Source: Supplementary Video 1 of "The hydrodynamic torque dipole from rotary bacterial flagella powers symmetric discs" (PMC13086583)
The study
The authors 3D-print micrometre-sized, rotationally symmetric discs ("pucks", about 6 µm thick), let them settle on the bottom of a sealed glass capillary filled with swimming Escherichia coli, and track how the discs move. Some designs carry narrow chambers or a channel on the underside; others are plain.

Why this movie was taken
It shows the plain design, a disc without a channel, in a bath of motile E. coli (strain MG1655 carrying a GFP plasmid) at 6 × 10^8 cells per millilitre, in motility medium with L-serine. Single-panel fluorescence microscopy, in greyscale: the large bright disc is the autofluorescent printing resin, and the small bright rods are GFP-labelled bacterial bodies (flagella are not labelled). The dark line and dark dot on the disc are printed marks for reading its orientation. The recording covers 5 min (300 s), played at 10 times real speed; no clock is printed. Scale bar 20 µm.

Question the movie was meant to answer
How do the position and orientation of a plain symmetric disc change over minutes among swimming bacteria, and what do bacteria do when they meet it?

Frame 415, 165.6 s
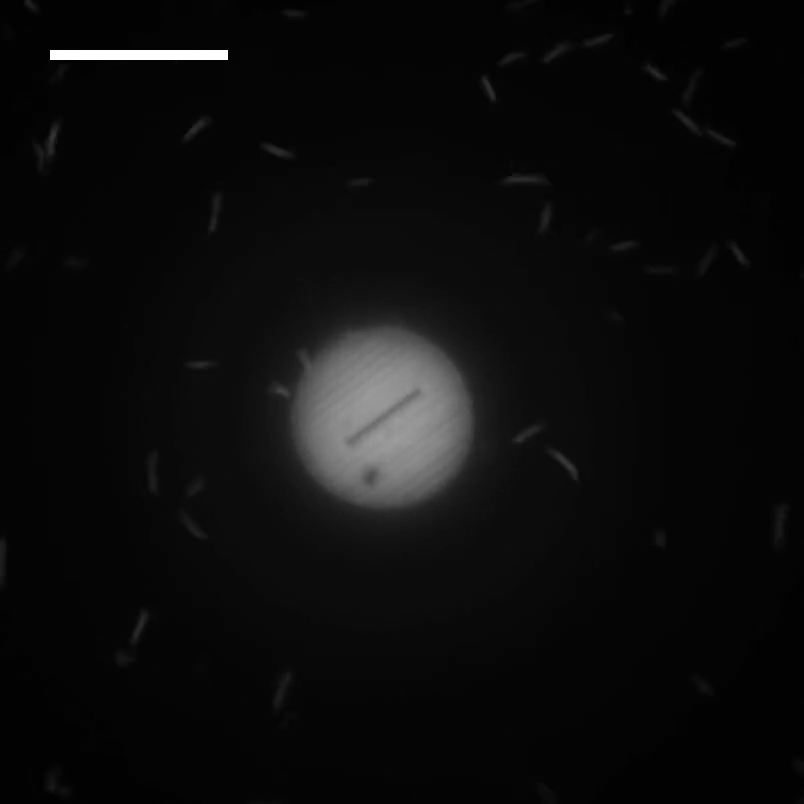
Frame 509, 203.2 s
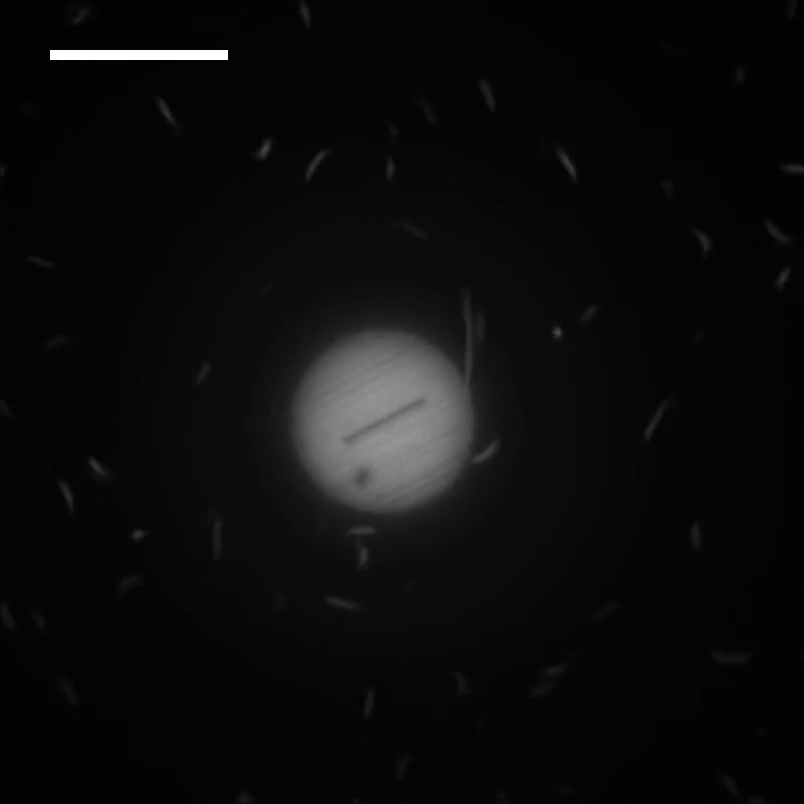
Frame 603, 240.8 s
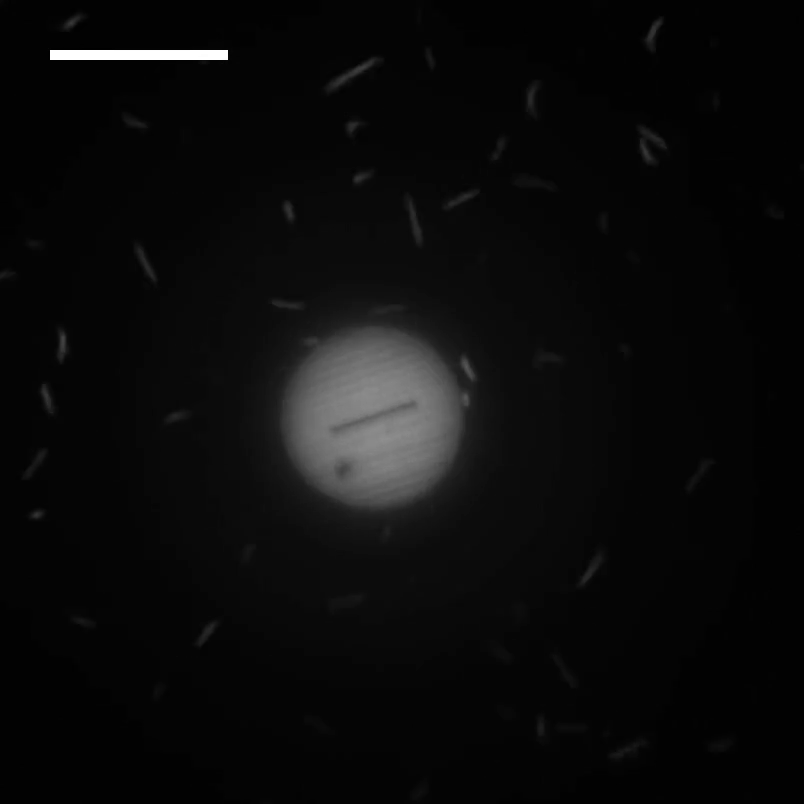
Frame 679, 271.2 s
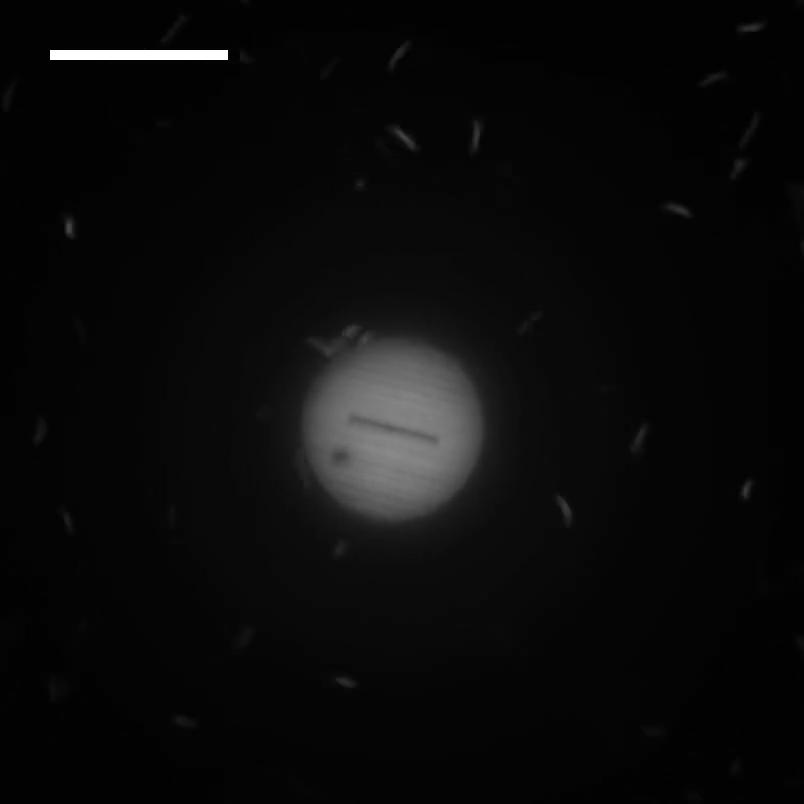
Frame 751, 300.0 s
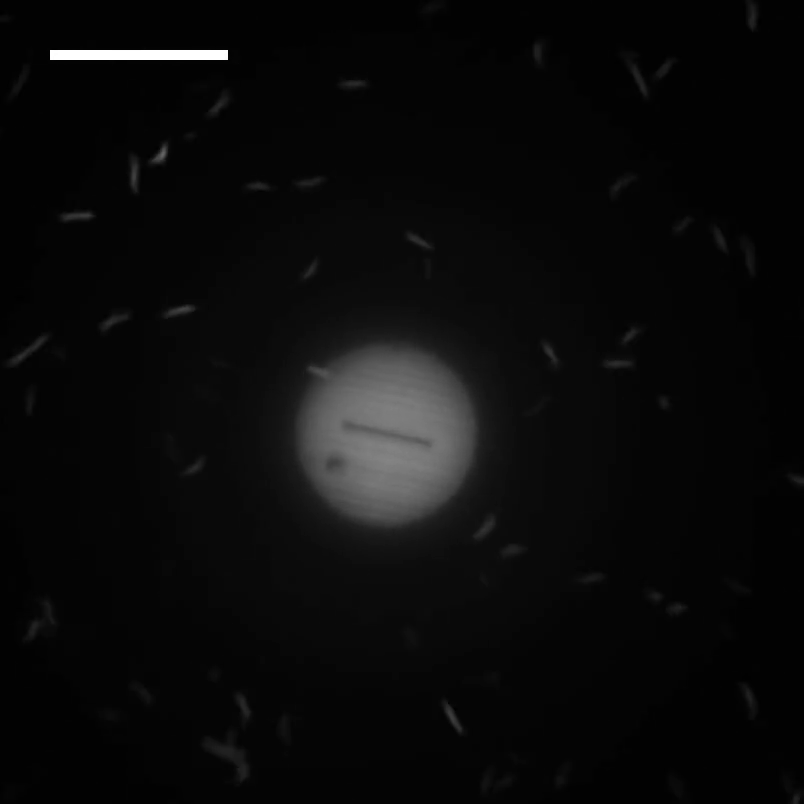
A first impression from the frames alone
One burst turns the disc about 30° and shifts it sideways, in a direction the visible cells do not obviously push. Frames: between about 250.8 and 267 s the line goes from about 15° on one side of horizontal to about 13° on the other. The peak is near 8° per second just after 256.0 s, roughly 20 times the movie's mean rate. The centre moves about 1.5–2 µm to the right. The clearest contacts at 256.8 s are cells nosed nearly end-on against the lower rim, which would push the disc mostly upward. Inference: an unseen actor is likely, such as a swimmer or its flagella briefly wedged beneath the disc, or a momentary release from floor friction. This is the best single event for finding where torque is applied.

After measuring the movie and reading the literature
A disc's largest turn among bacteria, cause unresolved
One plain plastic disc among swimming bacteria made one unusually large clockwise turn and sideways shift; no bacterium was seen beneath its inner part, and pushes by bacteria at its rim are the likeliest but unproven cause.

What could not be tested comes first. The cause of this burst needs every contacting cell followed at the original 10 frames per second; the supplied frames are 0.8 s apart. There is one burst on one disc, and no second plain disc among the movies. The cause is therefore inferred.

What is seen is clear. The disc normally creeps clockwise at 0.44 deg/s. Between frames 627 and 667 it turns 32 deg, and two independent angle measurements agree. The fastest interval is 6.4 deg, or 8 deg/s. During frames 635-663 the centre moves 2.1 um right. No other window of 0.8 to 16 s turns as far, and resampling the rest of the movie reproduced it in 0 of 5000 runs. The first reader's observation stands.

The proposed hidden actor is not supported. In 20 of 20 sampled frames no rod appears beneath the inner disc. Artificial rods fainter than about 90% of real cells were found 60 of 60 times. The outer 2 um and unlabelled flagella remain untested. A raw loss of edge sharpness suggested lift but was not exceptional after correction.

Rim collisions remain likeliest, with mixed evidence. In favour, the lower cell at 256.0 s is oblique rather than end-on. At 257.6-259.2 s rods lie nearly tangential along the upper, right, then lower-right rim. Interval 645-647 has the movie's strongest clockwise sliding score, and 5 of 6 intervals in the sharp part are above the median. The mean centre of rotation, 4.2 um below centre, is near the 5 um inferred for one push on the top rim.

Against it, interval 643-645 scores strongly counter-clockwise, and only 11 of 20 intervals in the whole event are above the median. Rim cells are no more numerous than usual. Sliding hardly predicts rotation elsewhere, and turn and shift are uncorrelated outside the event. The first part of the burst has a rotation centre near the disc centre, unlike one push. The peak needs 0.7 to 1.0 pN, more than one to three cells give at 0.2 pN each, though the 11 s average, about 0.3 pN, needs only one or two. A brief gain in mobility is not excluded.

The paper describes noisy collisions and mean drift, not this burst; its plotted 10 um trace seems to be another disc. Jump-like displacements from sustained pushing are known for tracers (PMC11509676), and large speed fluctuations for flat rotors (PMC5493761). I conclude it is a real, single extreme, probably of ordinary collisional driving.

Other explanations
1. Transient gain in mobility: lift or loss of floor contact (about 18%, possibly combined with collisions). For: force is short at the peak, rim occupancy is ordinary, rotation and translation rise together; raw edge sharpness and texture contrast dip during the burst to the movie's extremes. Against: the edge dip is not exceptional after correction for the disc's own uneven edge (event -0.41e-3, elsewhere -0.46e-3). The texture dip was not corrected in the same way.
2. Unlabelled flagella of a rim cell reaching under the edge (about 8%). For: same clockwise sense as cells entering channels. Against: no direct evidence; cannot be tested with unlabelled flagella.
3. GFP-labelled cell beneath the disc (about 4%). Against: no rod seen in residuals of 20 of 20 sampled frames 629-667; injected rods detected 60 of 60 at 0.08 of disc brightness, while real cells have median 0.19, 10th percentile 0.10. Limits: tested only to 58 px of the 90 px radius for injections and 70 px for detection, so the outer 2 um or more is untested; frame 657 (0.054) just exceeds the 0.052 threshold, but lies near the centre beside the printed line. The paper says bacteria did not cross underneath.
4. Flow jump or stage jump adding to the shift (about 4%): not directly testable; a stage move cannot rotate the disc.
5. Something else, unidentified (about 5%). Tracking artefact <1%: two angle methods agree.

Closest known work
Nearest, PMC11509676 (opened): passive colloids among Serratia make jump-like large displacements when one or several bacteria push in one direction, giving heavy-tailed displacements. Same kind of event; differs in being translation of tracers at an air-water interface. What is left as new is only one example of such a jump in the rotation (with coupled shift) of one plain disc.
PMC13086583 (source, opened): same disc and cause class; treats mean rate and diffusivity only.
PMC5493761 (opened): flat rotors in bacterial baths have stochastic cell arrangement and speed fluctuations comparable to the mean; 0.2 pN per cell. Not plain discs.
PMC11116446 (opened): collision model of a passive colloid; notes solid friction could rotate it; no rotation bursts in the passages read.
PMC4992151 (abstract only): algae displace particles by rare close encounters.

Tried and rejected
Edge-sharpness dip as evidence of lift: not an outlier after correction and unrelated to speed elsewhere (r = -0.03, null sd 0.10). Brightness tilt: probably follows the printed dot's angle (inference). Signed rim-sliding score as predictor of rotation: too weak. Rim occupancy: weakly linked to step size (r = 0.21); 4 s occupancy in the event ranges from the 26th to the 97th percentile, with the highest before the burst, not at its peak. Long-dwelling rim objects at frames 297-329, 355-371, 491-505 gave only 6.0, 4.7 and -0.4 deg. Shift and turn are not coupled in general: outside the event their correlation is -0.07, so one rim push is not the usual pattern. Angle tracking in movie 2 was too noisy; movie 4 has chambered discs, so neither tests a plain disc.

